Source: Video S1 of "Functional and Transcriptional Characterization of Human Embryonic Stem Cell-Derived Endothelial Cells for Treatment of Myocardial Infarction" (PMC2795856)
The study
The authors derive endothelial cells from human embryonic stem cells (H9 line), compare their gene expression with that of human umbilical vein endothelial cells, and test what they do after transplantation into immunodeficient mice.

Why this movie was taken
It belongs to the dorsal window chamber test. The cells carry a firefly luciferase-eGFP reporter. They were cultured for one day in collagen I and Matrigel, without supporting fibroblasts, and a disc of this gel was implanted under a glass window in the back skin of a living SCID mouse. The window was imaged by laser-scanning intravital microscopy. Going by the matching figure, green is eGFP in the human cells and red is Angiosense 680, a fluorescent agent injected into a vein to label circulating blood; the movie itself has no colour key. Single panel. The day after implantation, frame interval and scale are not stated for this movie.

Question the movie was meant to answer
What is the relation between the implanted human cells and the mouse's blood circulation?

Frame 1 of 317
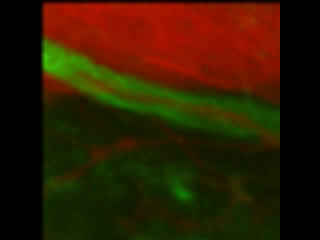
Human endothelial cells derived from embryonic stem cells sit here in living mouse skin, where the question is whether they join the host's blood supply. Endothelial cells normally form the inner lining of vessels: they attach to matrix, bind one another at junctions and enclose a lumen. In a collagen–Matrigel implant they can assemble into cords and tubes, but these carry blood only if their lumens connect with host vessels. eGFP marks the human cells, and Angiosense, injected into a vein, marks plasma that reaches the tissue.

In this frame, eGFP signal forms a long band that splits into two parallel walls with a weaker Angiosense core between them, the arrangement expected of a human-lined tube containing mouse plasma. Beside it lies a broad Angiosense-filled region, probably a large host vessel, though pooled, leaked agent could look similar. Thin, branching Angiosense tracks on the other side are probably small host vessels. At the band's dimmer end, the near wall stops, and the Angiosense core runs on beyond it to meet one of these thin tracks in a fork. This is the likeliest place for a link with the host. A compact eGFP-bright body near the small vessels may be a human cell or cluster outside the band.

One still image cannot show flow, and a fork in projection may be two vessels crossing at different depths. The core could also be a host vessel running above, below or inside the human cells, and autofluorescent matrix or vessel wall could contribute to the band.

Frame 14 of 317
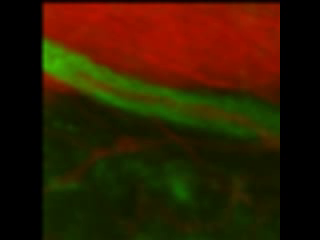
The human-lined band keeps its arrangement over this interval: two eGFP walls still flank a continuous, weaker Angiosense core, with no visible widening, branching or cell migration. The core stays aligned with the walls, which fits plasma inside a human-lined tube, but a host vessel lying against the cells would look much the same.

The compact eGFP-bright body becomes dimmer and more diffuse, and the Angiosense streak along the edge of the broad region fades. The interval holds only two distinct images, so how abruptly this happened cannot be judged. A small depth movement of the living skin would explain the softer eGFP body better than loss of eGFP would. The streak need not share that cause, because unlabelled blood cells could have displaced plasma there.

In the small host vessel on the other side of the band, one of two Angiosense-bright swellings dims. The branched spot farther along that network stays in place, so a local rearrangement of blood, or a local movement of that vessel, is more likely than a sideways shift of the whole skin. None of these changes can be followed in a direction. Flow, and therefore a working connection to the mouse circulation, remains unshown.

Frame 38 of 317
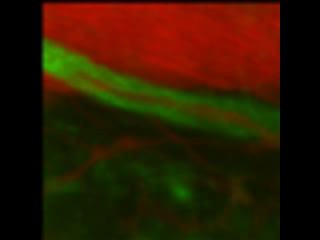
The human-lined band stays structurally stable: its two eGFP walls and the weaker Angiosense core between them keep their width and course, so no remodelling, sprouting or change in calibre is visible. The core neither empties nor fills, which fits either a steadily perfused lumen or plasma standing still.

The compact eGFP-bright body sharpens and brightens again toward the end of the interval, while the band barely changes. This recovery supports the earlier reading that tissue moved slightly in depth, because a cell that had died or lost its eGFP would not be expected to regain it this way.

In the broad Angiosense region, faint streaks running roughly along the band keep rearranging without any one persisting. Unlabelled blood cells displacing plasma in a large host vessel would probably look like this, but noise could contribute. The human-lined core shows no comparable pattern, so flow inside it remains unshown.

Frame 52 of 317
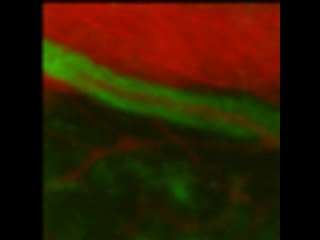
The human-lined band again shows no remodelling: its eGFP walls hold their course and spacing around the Angiosense core, which neither fills nor empties. Partway along, a faint oblique trace of eGFP crosses the core and stays in place. The Angiosense core runs on past it with only a slight dip, so the trace is probably part of a human cell or wall fold lying over or under the lumen, rather than a partition across it.

The compact eGFP-bright body dims and blurs early in the interval, then stays much the same. Having faded, recovered and faded again while the band stayed steady, it is probably moving in and out of focus with small tissue movements, rather than changing its eGFP content.

In the small host vessel beyond the band, an Angiosense-bright swelling extends along the vessel early in the interval and then partly draws back. Its neighbours hardly shift, so plasma redistributing between passing blood cells is possible, as is a local vessel movement. In the broad Angiosense region, fine streaks still shift, but a darker oblique border beside the band largely persists. That border probably reflects fixed tissue or vessel shape rather than passing blood cells. No directed flow can be followed in these vessels or in the core.

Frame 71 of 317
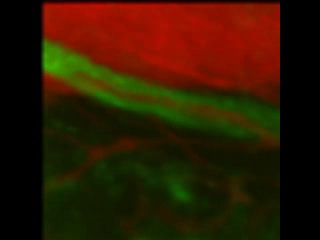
The human-lined band remains stable, with no change in calibre and no sprouting. The Angiosense core neither fills nor drains, and it passes the oblique eGFP trace almost undiminished at the same place. That fits a fixed cell or wall fold better than something carried by flow or blocking it.

The clearest change lies in the neighbouring host tissue. The Angiosense streak along the edge of the broad region becomes more distinct by the end, as the compact eGFP-bright body sharpens slightly. Their shared recovery could come from a small depth movement of the skin, but plasma filling the streak is equally possible. The streak's stable course suggests a lasting feature, perhaps a vessel margin or a layer of plasma along the wall.

The thin Angiosense tracks also show a clearer three-way junction, as expected of a host microvascular network. One oblique track reaches the band's margin, but it could join the tube or simply pass above or below it. A second thin track runs from the same network to the fork at the dimmer end of the band, where the Angiosense core emerges past the near eGFP wall. That fork is the stronger candidate for a link, although one plane cannot exclude a crossing. Flow remains unshown.

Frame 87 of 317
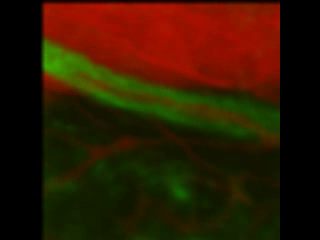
The human-lined band still holds its course and calibre, and its Angiosense core neither fills nor empties, so the interval adds no evidence of remodelling or of plasma moving through it.

The main change is in the broad Angiosense region. Partway through, the streak along its edge weakens while a darker patch becomes distinct beside it. By the end the streak is clearer but thinner, and the patch remains. Its return along nearly the same course supports a lasting vessel margin, adjoining small vessel or plasma layer along the wall. The patch lies in the same place in both of the new images this interval contains, so it is unlike a freely travelling blood cell, although two images are thin evidence. Slow or lodged unlabelled cells could exclude plasma there, but a slight tilt or depth shift of the skin, changing which part of a curved vessel is imaged, could look the same.

The small host tracks keep their layout. The oblique one can be followed to a branched Angiosense spot farther from the band, but whether its other end joins the human tube remains unresolved.

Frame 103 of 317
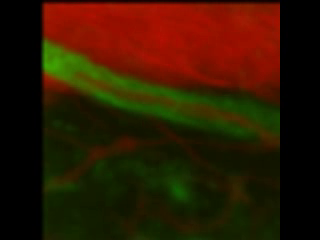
The human-lined band did not visibly remodel over this interval. Its eGFP walls keep their spacing, its Angiosense core neither fills nor empties, and the oblique eGFP trace still crosses the core at the same place. A trace this stationary is probably part of an anchored cell or wall rather than something carried in plasma.

In the neighbouring host tissue, the Angiosense streak and the darker patch beside it persist together, which favours a fixed fold, margin or small adjoining vessel over a single passing blood cell. Lodged cells could still account for the patch. The streak becomes somewhat clearer midway, while the compact eGFP-bright body softens and stays soft. Because the two now change in opposite directions, one uniform depth shift of the skin does not explain both. Local redistribution of blood in the broad region, independent of the eGFP body, is at least as likely as a tilt.

Fine texture in the broad region still rearranges without a traceable direction, and the small host tracks keep their layout, so blood flow through the human tube remains unshown.

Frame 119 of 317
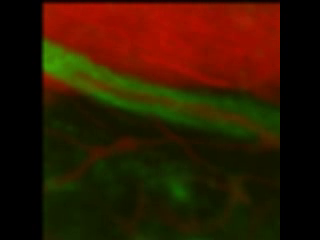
The plasma in the broad Angiosense region, probably a large host vessel, rearranges beside the human tube. At first the streak curves around the darker patch. The patch then weakens unevenly, and by the end it is almost gone, while the streak runs straighter and extends farther back along the band. A fixed fold or small adjoining vessel, which I favoured earlier, now looks less likely. Unlabelled blood cells may have lingered near the wall, excluding plasma, and then dispersed. In other small vessels, flowing red cells leave a plasma-rich layer along the wall, which could produce such a streak. A tilt of the skin remains possible, but the nearly unchanged band and small host tracks argue against a large shift.

The human-lined band keeps its calibre, and its Angiosense core neither fills nor empties. The oblique eGFP trace softens slightly but stays in place. Any blood movement suggested here therefore belongs to the neighbouring region; flow through the human tube remains unshown.

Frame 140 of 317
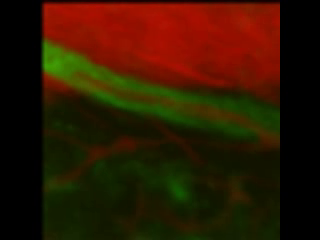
The host tissue beside the human tube shifts back toward an earlier state. In the broad Angiosense region the darker patch gradually re-forms next to the streak, in nearly the place it occupied before, and the streak becomes sharper. This return weakens my last suggestion that lingering blood cells had dispersed: a fixed wall contour or adjoining vessel passing in and out of focus fits better, although a recurrent eddy or renewed lodging of cells at the same site remains possible.

Late in the interval, the oblique host track brightens near the human band while its far end, toward the branched Angiosense spot, fades. A small skin tilt could explain both changes, as could blood cells displacing plasma from part of a capillary, but no dark gap can be followed along it.

The human-lined band keeps its calibre and its Angiosense core, so neither remodelling nor flow through it is shown, and the track's junction with it remains unresolved.

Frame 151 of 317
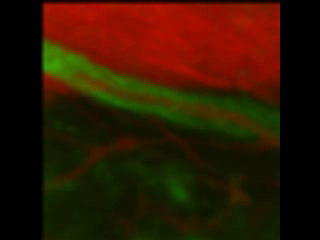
The host tissue beside the human tube switches between two appearances and back, which favours small skin movements, such as breathing, over vessel remodelling. The Angiosense streak in the broad region fades in one step, leaves a short remnant beside a darker patch, then returns along nearly its old course. The branched Angiosense spot on the other side of the tube also changes shape at both steps, and a shared shift in imaging depth explains this more simply than blood cells blocking and clearing two separate places. Passing cells could still contribute in the broad region.

The oblique host track reverses its last change: it dims near the human band, while its far end can again be traced toward the branched spot. That supports a continuous small vessel sloping through the imaging plane, but leaves its junction with the tube unresolved.

The human-lined walls and Angiosense core hold their arrangement, so flow inside them remains unshown.

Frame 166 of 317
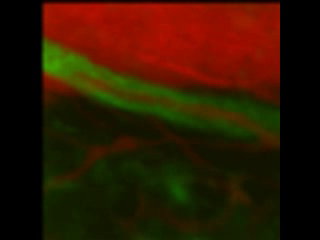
The plasma signal in the broad Angiosense region, probably a large host vessel, takes a new form beside an unchanged human tube. The streak along its edge reaches farther back along the band and becomes narrower and straighter, with a faint gap near its new end. It resembles the straight form seen around frame 119. Such a recurring shape can come from a fixed vessel margin or small adjoining vessel, but a plasma-rich layer that red cells disrupt and then leave to re-form along the same wall would also recur. Only one new image appears in this interval, so the change cannot be called sudden, progressive or lasting.

The compact eGFP-bright body and the human-lined band hardly alter with the streak, so nothing here points to a movement of the whole skin. The human-lined walls and Angiosense core keep their calibre, and the oblique eGFP trace stays in place, so neither remodelling nor flow inside the tube is shown. The small host tracks keep their layout, leaving their possible junction with it unresolved.

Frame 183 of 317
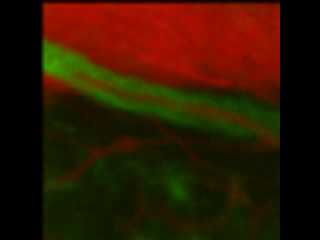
The plasma signal in the broad Angiosense region, probably a large host vessel, rearranges again beside a steady human tube. The streak along its edge fades while a darker patch becomes distinct; oblique striations then appear deeper in the region, and the streak finally returns, broader, along nearly its old course. Its recurrence fits a fixed vessel margin or adjoining small vessel, or a plasma layer re-forming along one wall. The striations run roughly along the region and could be unlabelled blood cells displacing plasma.

The movie repeats each image for eight frames, so this interval samples the tissue only three times after its start, and the pattern is largely new each time. Blood may have moved too far between images for its direction to be followed. The branched host spot stays nearly constant while the streak disappears and returns, which argues against one shared shift in depth, although the compact eGFP-bright body brightens slightly.

The human-lined walls and Angiosense core keep their calibre, so flow inside the tube remains unshown.

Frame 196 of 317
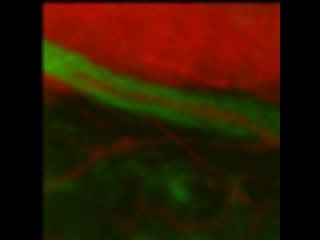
The plasma in the broad Angiosense region shows one modest rearrangement, while the human tube beside it stays unchanged. The streak along the edge loses signal partway along, leaving two segments with a dim gap next to the darker patch, and the oblique striations deeper in the region fade in the same image. It is the only new image in this interval, so how long the gap lasts is not known. Unlabelled blood cells spreading from the patch could exclude plasma at the gap, but a sloping vessel margin dipping out of focus there would look the same. The two segments keep nearly their old course, which favours a lasting structure or wall layer over a travelling streak of plasma.

The branched host spot and the compact eGFP-bright body keep nearly the same brightness, so a shift of the whole skin is not needed to explain the gap. The gap is seen in one place only, so it gives no flow direction. The human-lined walls and Angiosense core keep their calibre and continuity, leaving flow inside the tube unshown.

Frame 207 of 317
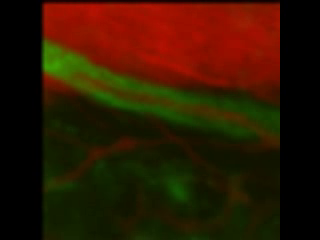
The plasma streak along the edge of the broad Angiosense region, probably a large host vessel, becomes continuous again beside an unchanged human tube. The dim gap is closed in both new images of this interval, and by the second the streak looks slightly narrower and crisper along its old course. The darker patch beside it persists throughout, so the gap probably did not come from cells spreading out of that patch, as I suggested last time. A lasting vessel margin or small adjoining vessel returning to focus would fit, and so would unlabelled cells that briefly blocked a plasma layer and moved on.

The branched host spot and the oblique track change very little while the gap closes, which mildly favours an event confined to the broad region. The human-lined walls keep their calibre, and their Angiosense core neither fills nor empties, so flow inside the tube and its junction with the host tracks remain unshown.

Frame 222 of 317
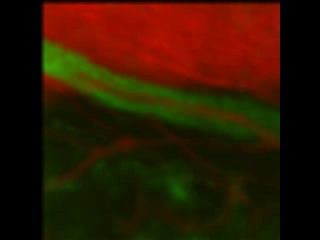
The plasma in the broad Angiosense region, probably a large host vessel, rearranges once beside an unchanged human tube. The streak along its edge loses contrast toward its rear, where the signal spreads into a patchier bright area. Its forward part stays on nearly the same course, and the darker patch beside it remains. A single new image carries this change, so its speed and duration are unknown. Unlabelled blood cells mixing into the plasma near the wall could break up the rear of the streak, but a slight change in the depth imaged through a curved wall would do the same. The persistent forward part fits either a lasting margin or a plasma layer that is disturbed only in places.

The oblique host track and branched spot stay much the same, which gives no sign of a wider skin movement. The human-lined walls and Angiosense core keep their calibre and continuity, so flow inside the tube and any junction with the host tracks remain unshown.

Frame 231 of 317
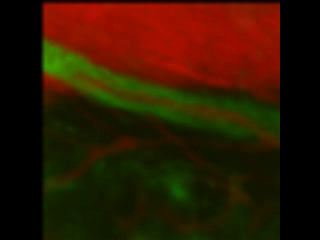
The plasma signal along the edge of the broad Angiosense region, probably a large host vessel, is lost and then regained beside an unchanged human tube. The streak weakens early and almost merges with its surroundings. It then returns crisply, in one step, along the course its forward part held before. The patchy bright area at its rear does not return and is replaced by fine striations running roughly along the streak.

A lasting margin or small vessel passing in and out of focus could explain this, but I earlier leaned too heavily on the recurring course: a plasma layer that red cells intermittently disrupt would also re-form along the same wall. The tube and the small host tracks barely change, so any skin movement was small or local.

The human-lined walls and their Angiosense core keep their calibre and continuity. The changing plasma pattern therefore belongs to the neighbouring region, and flow inside the tube remains unshown.

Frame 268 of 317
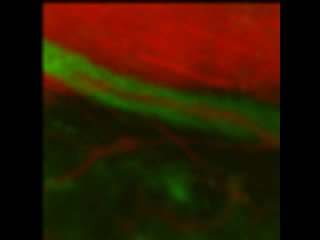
The plasma signal in the broad Angiosense region, probably a large host vessel, rearranges modestly beside a human tube of unchanged calibre. The streak along its edge first lengthens rearward, and the darker patch then becomes more distinct beside it; both largely persist. They appear together again, so plasma refilling the patch need not accompany a stronger streak. Unlabelled cells held near the wall beside a plasma-rich layer could produce this pair, as could a fixed, curved wall imaged at a slightly different depth.

By the end, the oblique host track is brighter in its middle part while its far part has faded, a milder form of the pattern seen around frame 140. That recurrence is compatible with a sloping small vessel sampled at changing depth, but plasma redistribution within it remains possible. The oblique eGFP trace across the core does not change, and the core stays filled without any travelling gap, so flow inside the tube and a junction with the host tracks remain unshown.

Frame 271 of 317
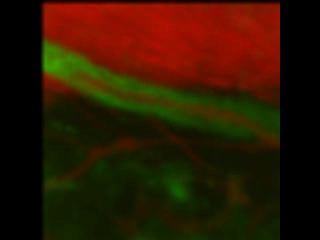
The plasma pattern in the broad Angiosense region, probably a large host vessel, breaks up from one image to the next beside an unchanged human tube. The continuous streak along its edge loses its middle, leaving a short forward remnant and a patchier rear part. The darker patch remains but grows softer and merges with the dim gap, while oblique striations appear deeper in the region. Unlabelled blood cells mixing into a plasma-rich layer near the wall could cause all of this, and the striations favour moving blood somewhat. Similar remnants and gaps appeared around frames 145 and 196, however, so a sloping margin leaving focus remains possible.

The oblique host track, the branched spot and the compact eGFP-bright body stay nearly the same while the streak breaks. A change confined to the broad region is therefore more likely than a movement of the whole skin. The eGFP walls and Angiosense core keep their arrangement, so flow inside the tube remains unshown.

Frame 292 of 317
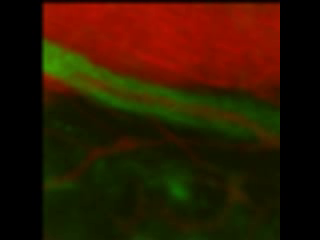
The plasma in the broad Angiosense region, probably a large host vessel, rearranges twice beside an unchanged human tube, once in each of the two new images. First, the streak along its edge becomes continuous again and the darker patch sharpens beside it. Then the streak breaks once more: its forward part shortens, the patch softens, and a bright rear segment remains, with fine striations around it. Unlabelled blood cells intermittently mixing into a plasma-rich layer near the wall could produce this alternation. A curved wall sampled at changing depth remains possible.

The oblique host track and the branched spot change only slightly and not in step with the streak, so they give no clear sign of a shared depth shift. The eGFP walls keep their calibre, and the Angiosense core remains filled without a travelling gap, so flow inside the tube and its junction with the host tracks remain unshown.

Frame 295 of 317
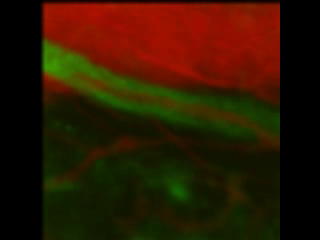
The plasma signal at the edge of the broad Angiosense region, probably a large host vessel, returns to its continuous form in the next image, beside an unchanged human tube. The streak regains its missing forward part and runs unbroken beside the darker patch, which is distinct again, while the fine striations deeper in the region fade. The rear segment lies on nearly the same course as the restored streak, so a lasting margin or small adjoining vessel remains possible. Red cells that briefly disrupted a plasma-rich layer along the wall could produce the same cycle.

The branched host spot and the compact eGFP-bright body keep nearly the same brightness across the change, and the oblique track differs only slightly. The streak therefore comes back without a matching change elsewhere, which favours blood rearranging within the broad region over a shift of the whole skin. The eGFP walls keep their calibre and the Angiosense core stays filled, so flow inside the tube and its junction with the host tracks remain unshown.

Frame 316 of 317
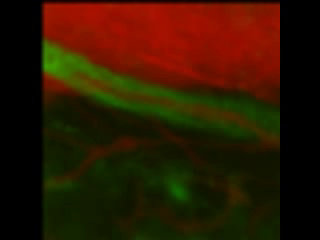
The plasma pattern in the broad Angiosense region, probably a large host vessel, changes mildly beside an unchanged human tube. The streak along its edge stays continuous, but late in the interval it straightens and narrows beside the darker patch. This resembles the straight form seen around frames 119 and 166. That recurrence fits a lasting wall contour or small adjoining vessel, but a plasma-rich layer re-forming along the same wall remains possible.

As the movie closes, the eGFP walls have kept their calibre and the Angiosense core has stayed equally filled throughout. eGFP has dimmed by about a fifth since the first frame, mostly in the first half and along the whole band, while background signal also fell. Bleaching or a slow focus drift is therefore more likely than loss of human cells.

The stability fits a human-lined tube holding mouse plasma, and Angiosense there would imply access from the circulation, by connection or leakage. At the band's dimmer end, the core still runs past the end of the near eGFP wall to the fork with a thin host track, the best candidate for a link. A host vessel overlapped or wrapped by the human cells would look alike, and no flow was resolved in the core, so functional connection is plausible but unproven here.

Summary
Endothelial cells line vessels and can assemble into tubes, but an engrafted tube carries blood only if its lumen joins host vessels. From frame 1 to 316, an eGFP band, presumably human endothelium, keeps two walls around an Angiosense core of steady brightness. It shows no sprouting, migration or change in calibre, and the core neither fills nor empties. eGFP dims by about a fifth, mostly before frame 170, along the whole band; bleaching or slow focus drift is likelier than cell loss. The movie therefore samples an established arrangement, not its assembly.

The changing signal lies mainly next door, in a broad Angiosense region that is probably a large host vessel. The movie contains about 40 distinct images, each repeated for eight frames, so jumps and quiet spells between frames say nothing about speed. From image to image the region's texture is largely renewed, in streaks running along the band, while an edge streak and adjoining darker patch keep weakening and re-forming in one place: the streak straightens around 119 and 166, returns crisply by 231, and breaks and recovers between 271 and 295. Blood cells disturbing a plasma layer along the wall could do this; such layers are known to fluctuate in width (PMC4621848). Over the whole movie the streak does not vary with the compact eGFP body, the oblique host track or the branched spot, so skin movement is not its general cause. The image at frames 143–150 is the exception: several structures change together, as in a small skin shift. No direction of movement could be recovered, and without a frame interval, rates cannot be given.

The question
The movie answers this partly. Frames 1, 87, 166, 231 and 316 all show Angiosense between eGFP walls, as expected if mouse plasma occupies a human-lined tube. At the band's dimmer end, the near eGFP wall stops and the Angiosense core continues past it to meet a thin host track in a fork that persists throughout. This is the movie's best evidence for a link with the mouse circulation. It remains a projection: the vessels may cross at different depths, and leakage into the tube or a host vessel overlapping the human cells could look similar. Overlap is a real concern because, at the band's brightest end, Angiosense lies on both sides of it. No moving cell, plasma gap or filling front appears inside the tube, so perfusion is not demonstrated, but images this sparse could miss steady flow. In another implant, patterned human endothelial cords were perfused with host blood by three days (PMC7058427); the day imaged here is not stated.

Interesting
The core leaving its eGFP wall and joining a host track could be a human-to-host transition in a mosaic vessel. It could equally be a host vessel that human cells cover for part of its length. Implanted human endothelial cells have been described as first wrapping host vessels and then tapping into them (PMC6630638). Confidence is low; a depth stack with human- and mouse-specific CD31 staining would distinguish these.

The eGFP walls look about as thick as the core, which is much for single endothelial layers, and run beside the broad vessel, rather like a paired arteriole and vein. Human cells might wrap a host arteriole, or its wall might autofluoresce; blur could also thicken thin walls. Confidence is low to moderate. Test with an implant lacking human cells, spectral imaging, and human CD31 with smooth-muscle actin staining.

The broad region's streak repeatedly re-forms along nearly one course. I am confident that it recurs, and moderately confident that moving blood, rather than skin movement, changes it; whether the lasting course is a plasma layer or fixed anatomy is unsure. Fast line scans with labelled red cells and simultaneous depth tracking would decide.

